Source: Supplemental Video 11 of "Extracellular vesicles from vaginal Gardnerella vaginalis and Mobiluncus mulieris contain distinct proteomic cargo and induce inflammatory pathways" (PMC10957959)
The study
The authors isolate extracellular vesicles by ultracentrifugation from cultures of three vaginal bacteria (Lactobacillus crispatus, Gardnerella vaginalis, Mobiluncus mulieris), label them, and test how human cervical and vaginal epithelial cells and immune cells interact with them.

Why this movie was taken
It is a control in the live-imaging set. Human ectocervical epithelial cells (Ect1/E6E7) were stained with a CytoPainter live-cell dye (green) and given the control preparation: NYC III culture medium without bacteria, taken through the same isolation and labelled with rhodamine B isothiocyanate (red). Single-panel confocal time-lapse (Zeiss 880), from about 30 min to 1 h after the preparation was added. The methods state one image per minute for 30 min, but the file has 46 frames, so the exact interval is unsure. No clock or scale bar is visible in the first and last frames; the scale is not given.

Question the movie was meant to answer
With the control preparation, is any red signal seen on or in the green cells, and does it or the cells' appearance change over the recording?

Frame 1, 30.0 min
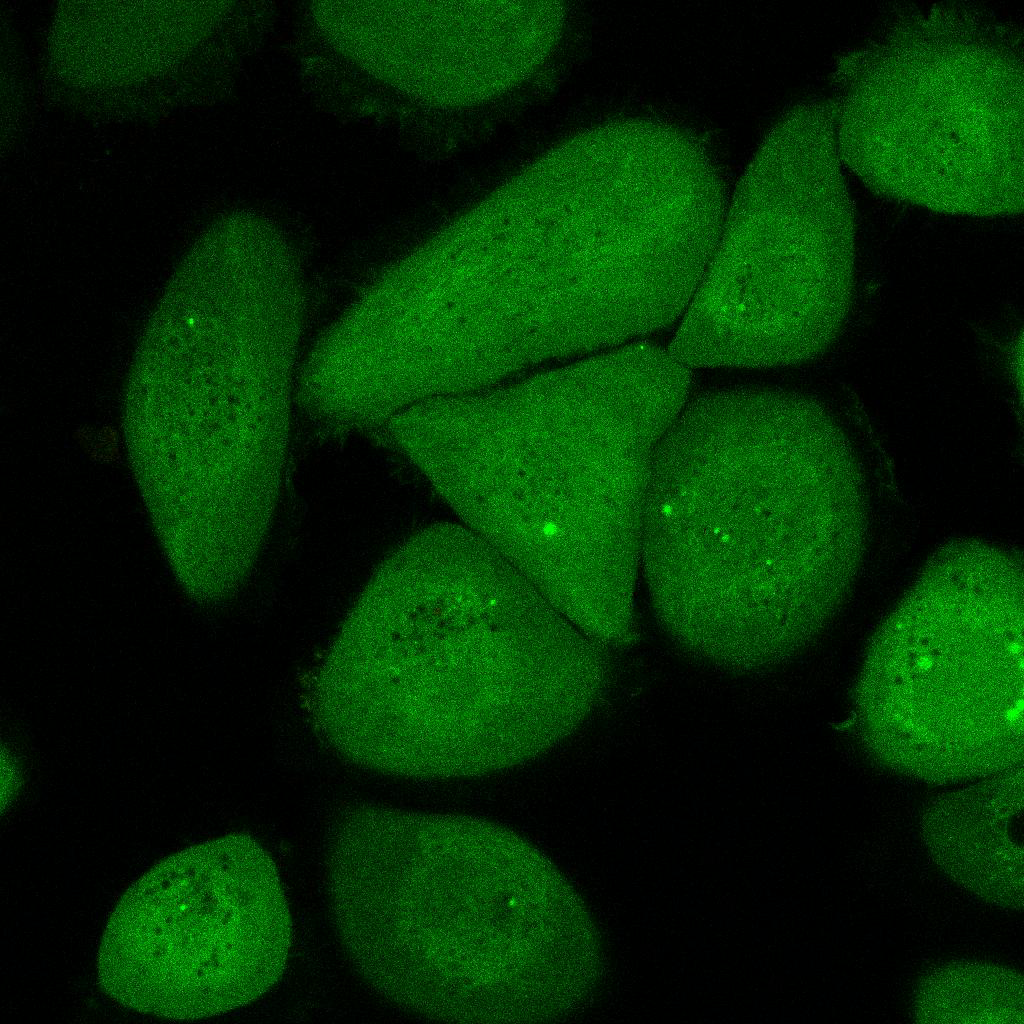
These ectocervical epithelial cells come from the lining that meets vaginal bacteria and their products. In tissue they form a stratified barrier; here, immortalised by E6/E7, they grow as a sparse layer and can take up material from the medium by endocytosis. Bacterial vesicles labelled with rhodamine could bind or enter such cells, but so could dye aggregates or labelled medium proteins that sediment during ultracentrifugation; several other vesicle dyes pellet as aggregates in this way (PMC9417910). This bacteria-free preparation tests that background.

Half an hour after addition, the cells look intact: CytoPainter fills each cell body, as expected if membranes hold the dye in. Several cells meet along narrow borders, while others extend fine fringes, probably filopodia or retraction fibres. Small compartments exclude the dye and are probably endocytic vacuoles or lipid droplets. A few puncta instead concentrate CytoPainter, perhaps lysosomes.

The control starts nearly, but not wholly, negative. A faint rhodamine-bearing patch lies just outside the elongated, isolated cell. The lower cell, beneath the triangular one, carries a weaker trace on its frilled free edge. Inside that cell, one tiny rhodamine-channel spot sits where CytoPainter is dim, among the dye-excluding compartments. It could be labelled material already endocytosed, or an autofluorescent lysosome.

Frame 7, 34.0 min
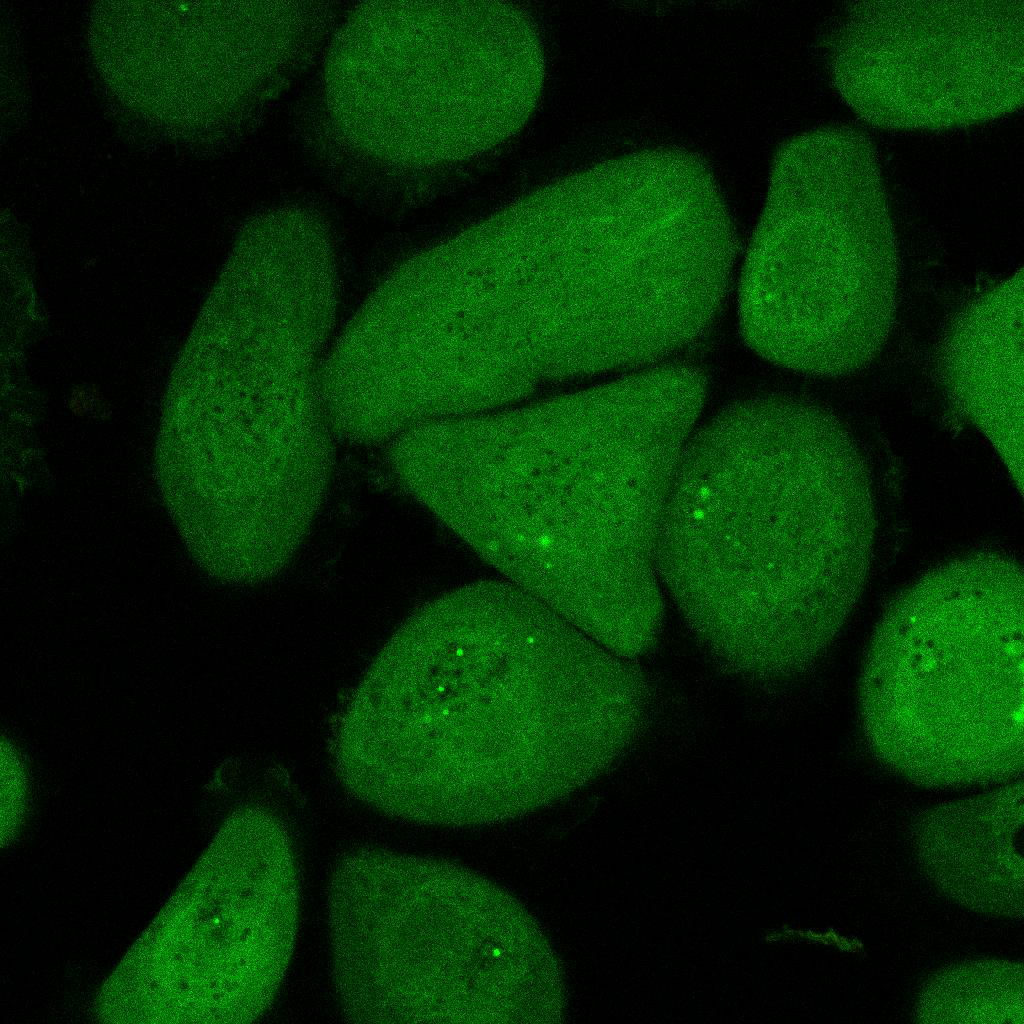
The cells are alive and motile, rearranging their contacts while rhodamine stays sparse. The small tapered cell gives up its neighbours: the pointed corner wedged between the large elongated cell and the triangular cell is still attached at 31.3 min but has let go by 32.0 min. The cell then rounds off at that end, and its opposite tip shortens as the neighbour there moves away. This looks like adhesion release followed by actomyosin recoil.

The elongated cell that stood apart shifts toward the large one and now abuts it. The low, compact cell stretches into a tapered shape behind a frilled edge, probably a ruffling lamellipodium. A thin strip enters a cell-free gap at 30.7 min, then shifts and turns from frame to frame. It carries both CytoPainter and weak rhodamine-channel signal, so it is more likely drifting cell debris with bound label than a cell's protrusion.

The lower cell keeps its tiny rhodamine-channel spot throughout, in a CytoPainter-dim place that moves with the cell. That fits an organelle loaded before recording or an autofluorescent one, not uptake happening now. The extracellular patch persists and ends farther from the elongated cell, as the two move apart.

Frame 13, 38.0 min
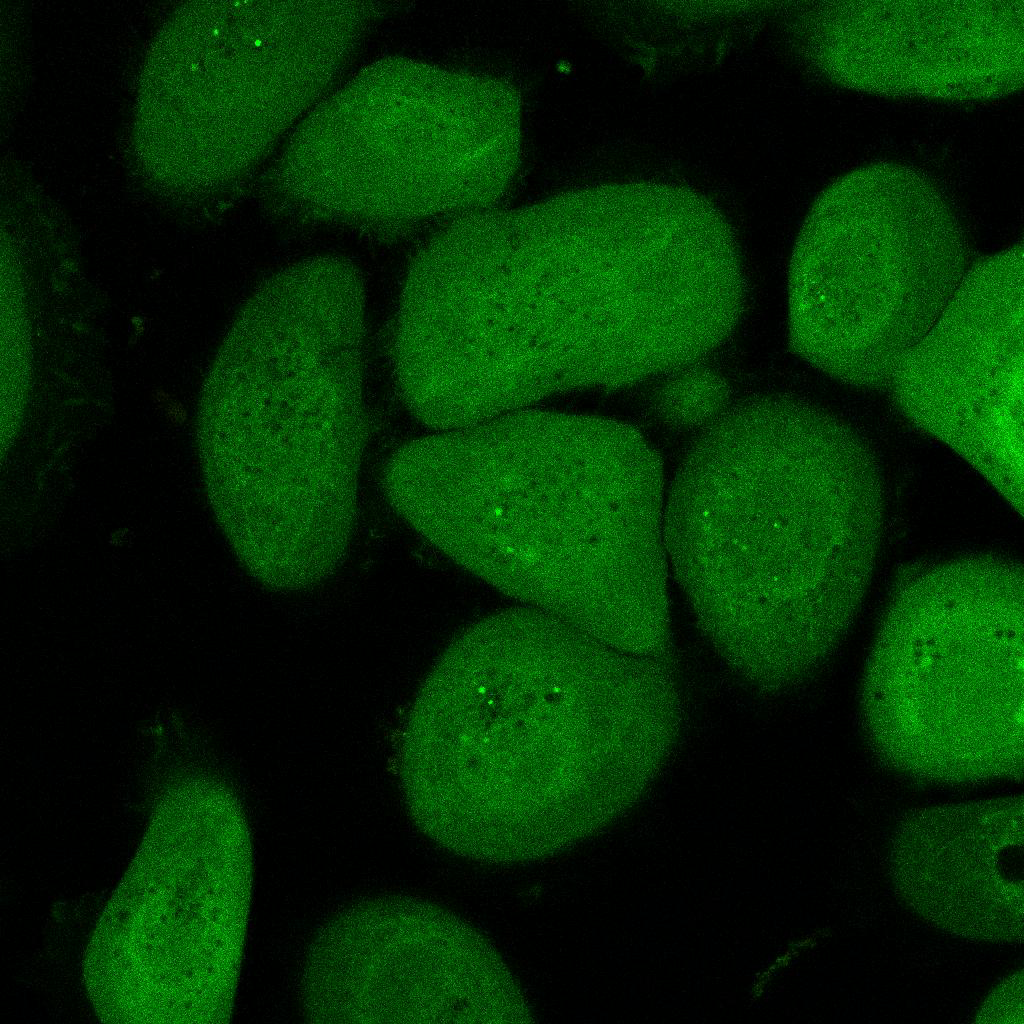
The cells keep trading contacts, and rhodamine shows no build-up in them. The small tapered cell pulls in its remaining tip and rounds up, while the bright cell beside it advances behind a fringed edge, and by about 36 min they meet along a smooth border. The oval cell likewise closes on its upper neighbour and turns angular, as if tension now acts through new adhesions.

Other contacts fail. The large elongated cell's abutment proves transient: that end withdraws while its opposite end stays put, so the cell shortens, probably by actomyosin contraction. The triangular cell loses its sharp corner late, by 37.3 min, just as a dim lobe appears in that gap. The lobe may be a neighbour's protrusion or the retracting corner moving out of focus.

The faint extracellular patch moves back toward the isolated elongated cell, faster than the cell itself moves, and now lies close to its trailing side. Trailing fibres may be pulling it in, or it may be drifting, but it remains outside. The lower cell's internal spot fades from view after 35.3 min. A second, fainter spot is glimpsed inside the elongated cell from 34.7 min, which may reflect organelles crossing the optical section.

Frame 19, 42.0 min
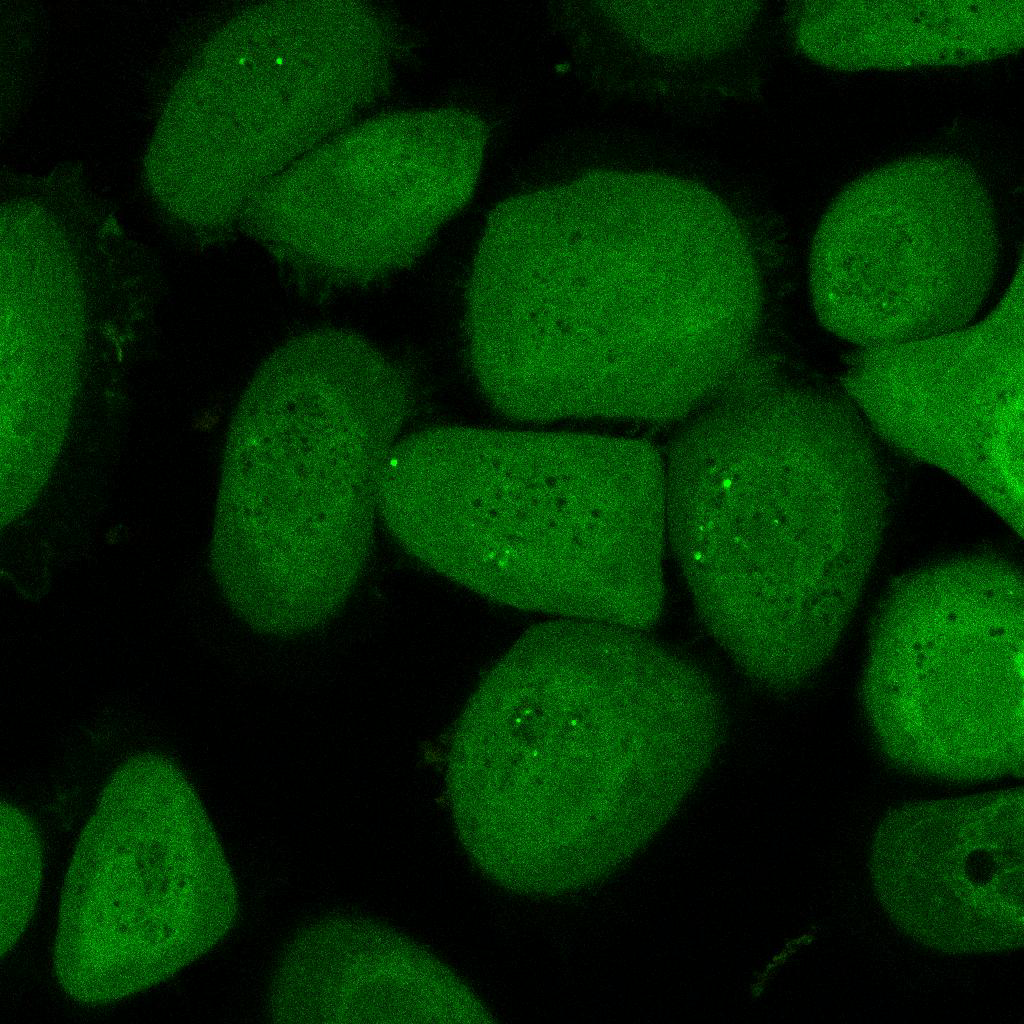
The cells keep moving by pairing protrusion at one edge with withdrawal at another. The isolated elongated cell pushes out a thin lamella toward the triangular cell by 39.3 min. Its body then follows, and the two meet by about 40.7 min, probably through actin-driven spreading and new adhesion. The punctum at that contact from 41.3 min carries CytoPainter without rhodamine-channel excess, so it is more likely an organelle than uptake.

The large cell keeps drawing in its withdrawing end while its opposite end creeps forward, so it rounds up. The triangular cell's lower point persists to 40.7 min, then blunts quickly, as expected when an adhesion gives way under tension. The cell at the far edge advances behind a broad, ruffling lamella.

The dim lobe merges with the rounded neighbour's spreading edge, favouring a protrusion. The isolated strip has nearly stopped moving, as if it has caught on the substrate. The faint patch remains outside. The lower cell's tiny rhodamine-channel spot is back in view, and the elongated cell's fainter one travels with that cell. Neither brightens, so the cells hold a little signal without visibly gaining more.

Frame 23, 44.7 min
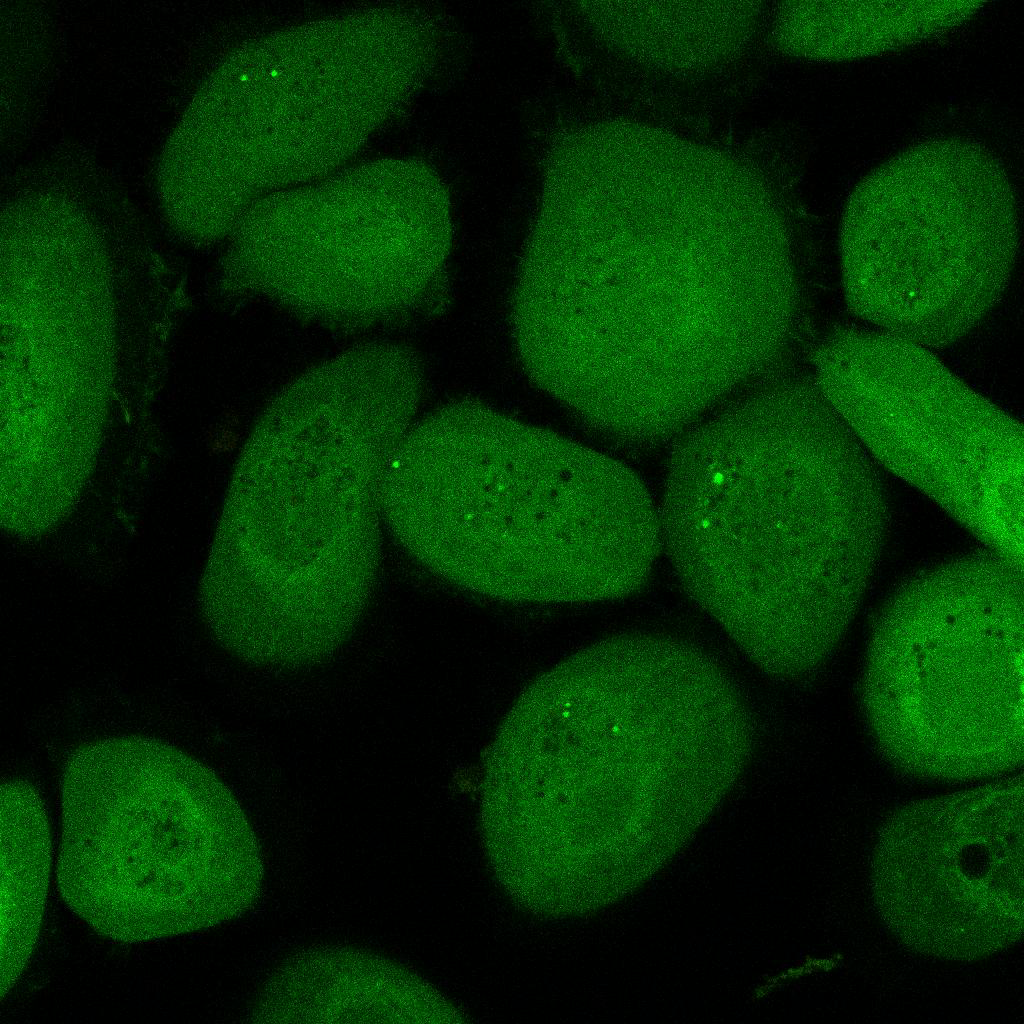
The cells now release several stretched edges quickly and round up, while others keep spreading. The bright cell loses its broad flank beside the rounded cell mainly by 42.7 min, then slims into a strap; its fringed tip still creeps toward the large cell. This fits local adhesion failure and contraction while the front stays anchored. The triangular cell's corners collapse by about 44 min, turning it oval and opening a gap from the cell below, as the large cell pushes into the neighbouring junction. The cell at the lower-left also loses its points.

The isolated elongated cell extends at both ends, its body filling the lamella along the new contact, where the CytoPainter punctum persists.

The faint extracellular patch remains outside. The clump on the lower cell's trailing edge has been carried along with it since the start, so it is attached. Its rhodamine signal is now about twice that at 38 min, by gathering more material or by coming into focus. The tiny spots inside the lower and elongated cells persist at similar strength. The isolated strip swings about one end, favouring tethered membrane or debris.

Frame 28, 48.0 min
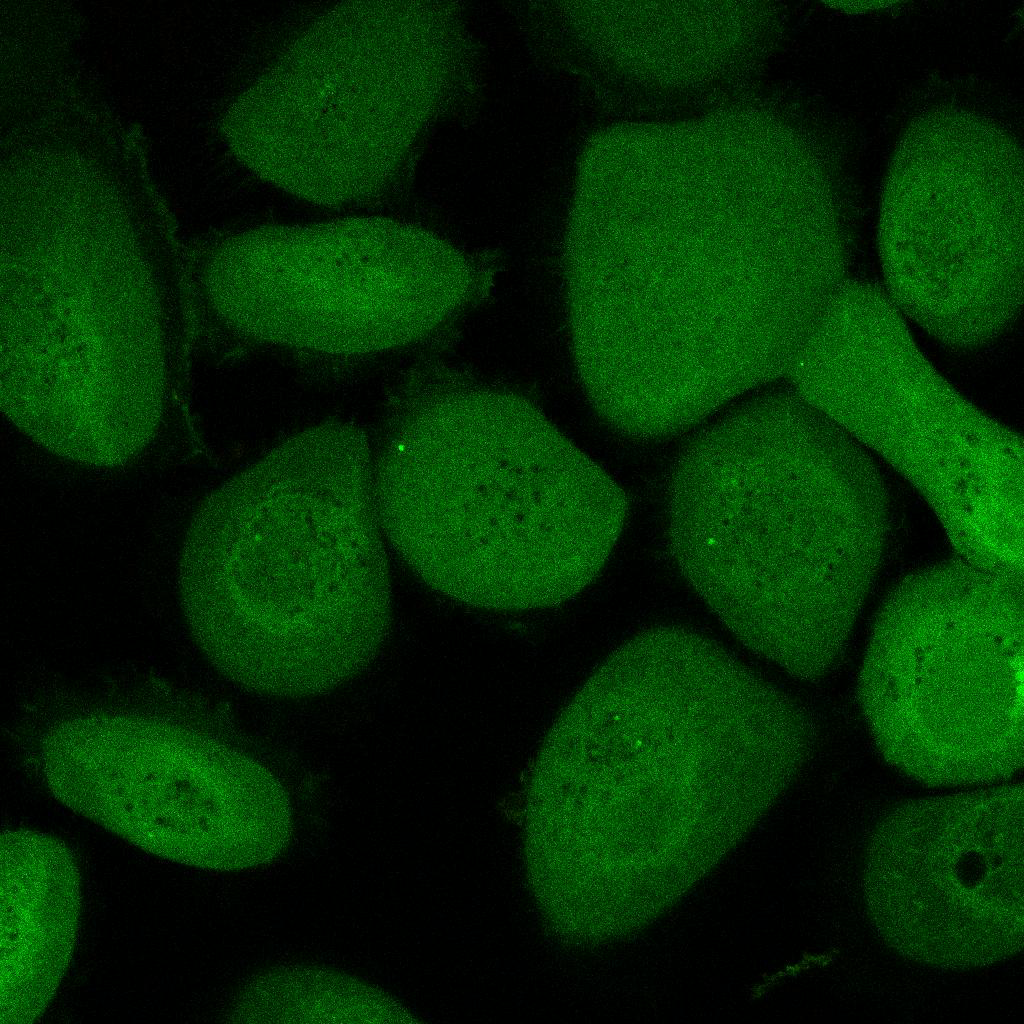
The cells still turn contacts over, and none gains rhodamine. The upper neighbour peels off the oval cell: its tail shortens through 46.7 min, and by 48 min a clear gap has opened. The oval cell meanwhile narrows into a spindle with fringed ends, as the far-edge cell's ruffling lamella closes on it. These changes suggest adhesion turnover and actomyosin contraction, with actin-driven spreading elsewhere.

The formerly triangular cell withdraws its pointed end from the neighbour on that side while spreading at the opposite edge. The CytoPainter punctum ends up inside its border, so it is probably that cell's organelle. The isolated elongated cell pulls in its upper tip and becomes teardrop-shaped. The bright cell's narrow front broadens against the large cell by about 46 min, consistent with a stable leading adhesion.

The extracellular patch keeps its rhodamine signal through 47.3 min, then drops to about a fifth of it at 48 min. The lower cell's edge clump is also weaker than at 45 min, and the tiny spots inside the lower and elongated cells slip below detection at 48 min. A small focus shift explains this better than loss or uptake.

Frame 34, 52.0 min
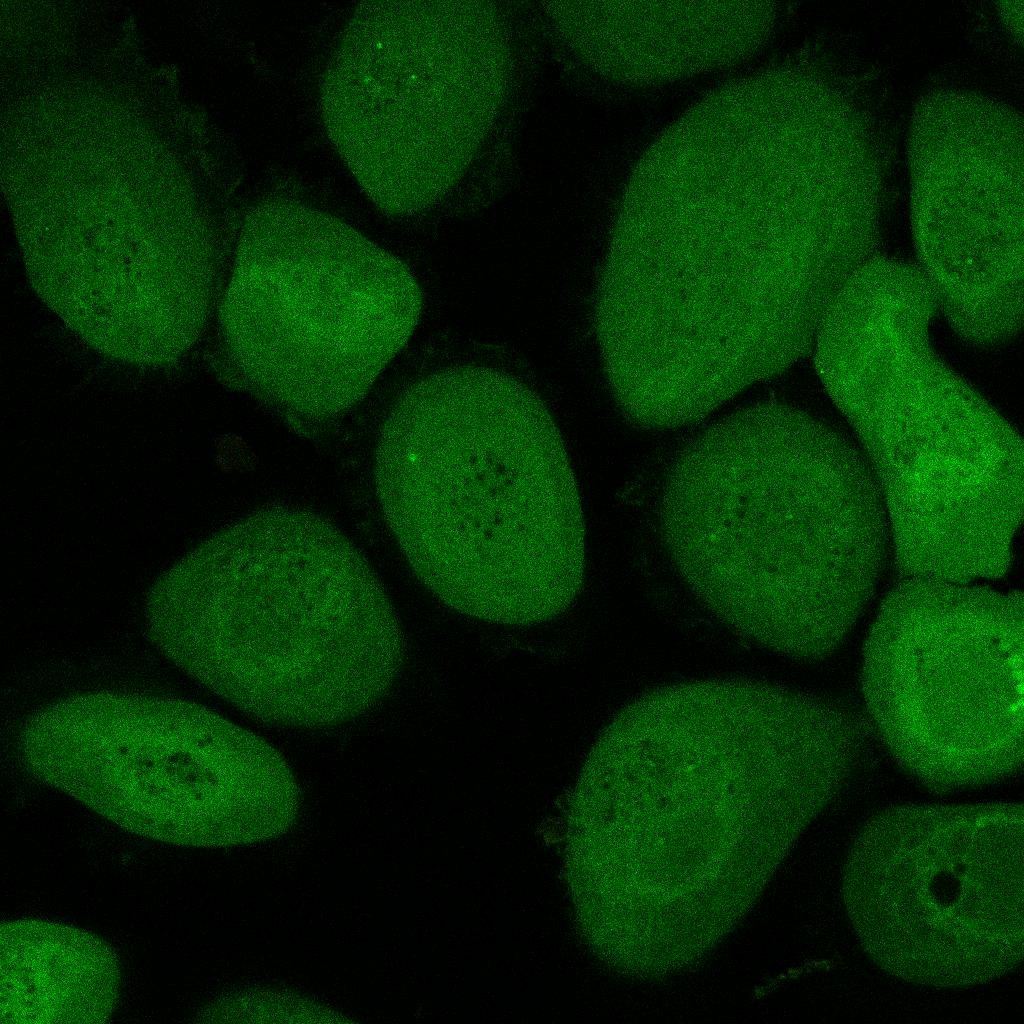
The cells keep repolarising, and rhodamine inside them does not build up. The oval cell changes most: its outer tip, facing away from the far-edge cell, draws in mainly by 50 min, while its lower side swells behind a fringed edge. By 52 min the spindle has become a compact polygon close against the far-edge cell, whose body has moved up into its own ruffled margin. Rear adhesion release with actomyosin contraction, coupled to actin-driven spreading, probably underlies this.

The teardrop cell loses its upper tip by about 49.3 min, rounds up, then spreads toward the lower-left cell. It separates from the formerly triangular cell by about 49 min; that cell becomes oval and keeps the CytoPainter punctum, strengthening the case that this is its organelle. The bright cell forms a waist but stays joined to the large cell. The lower cell draws out a long extension toward the compact cell beside it.

The rhodamine-bearing patch returns at full strength by 48.7 min, so its one-frame loss was probably focal. It stays nearly fixed in a cell-free gap, suggesting debris on the substrate. The faint spots inside the teardrop and lower cells also come back into view.

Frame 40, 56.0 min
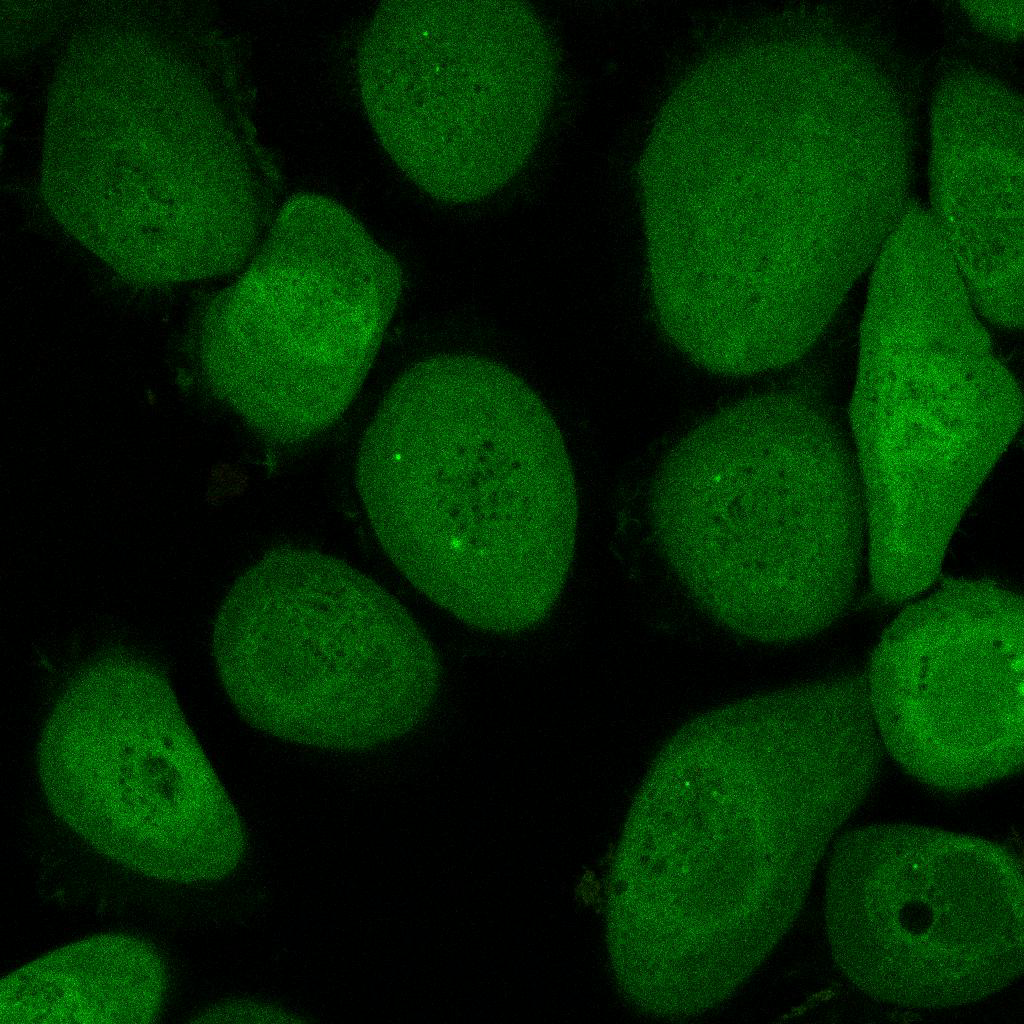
The cells keep remodelling their shape and contacts, without gaining visible rhodamine inside. The bright cell changes most. Its broad base on the cell below shrinks to a narrow foot, mostly by 54 min, while its waist fills out and its front becomes a wedge between the large cell and the edge neighbour. Its outer flank then bulges by 56 min. Contraction and loss of basal adhesion may redistribute the cytoplasm while both ends stay anchored. The large cell withdraws from the rounded cell, opening a gap.

The lower-left cell turns from lying flat to upright, drawing in its inner tip and spreading behind a fringed upper edge. The teardrop cell rounds into an oval and moves away from it, reversing its earlier approach.

A second CytoPainter punctum appears in the formerly triangular cell from 53.3 min and persists, probably an organelle entering focus. The lower cell's edge clump becomes clearly rhodamine-bearing, roughly two to three times its signal in the first minutes, yet stays on the surface. The small spot inside that cell remains but does not brighten, so there is no sign that the clump is feeding it. The teardrop cell's spot is no longer detectable. The patch stays extracellular.

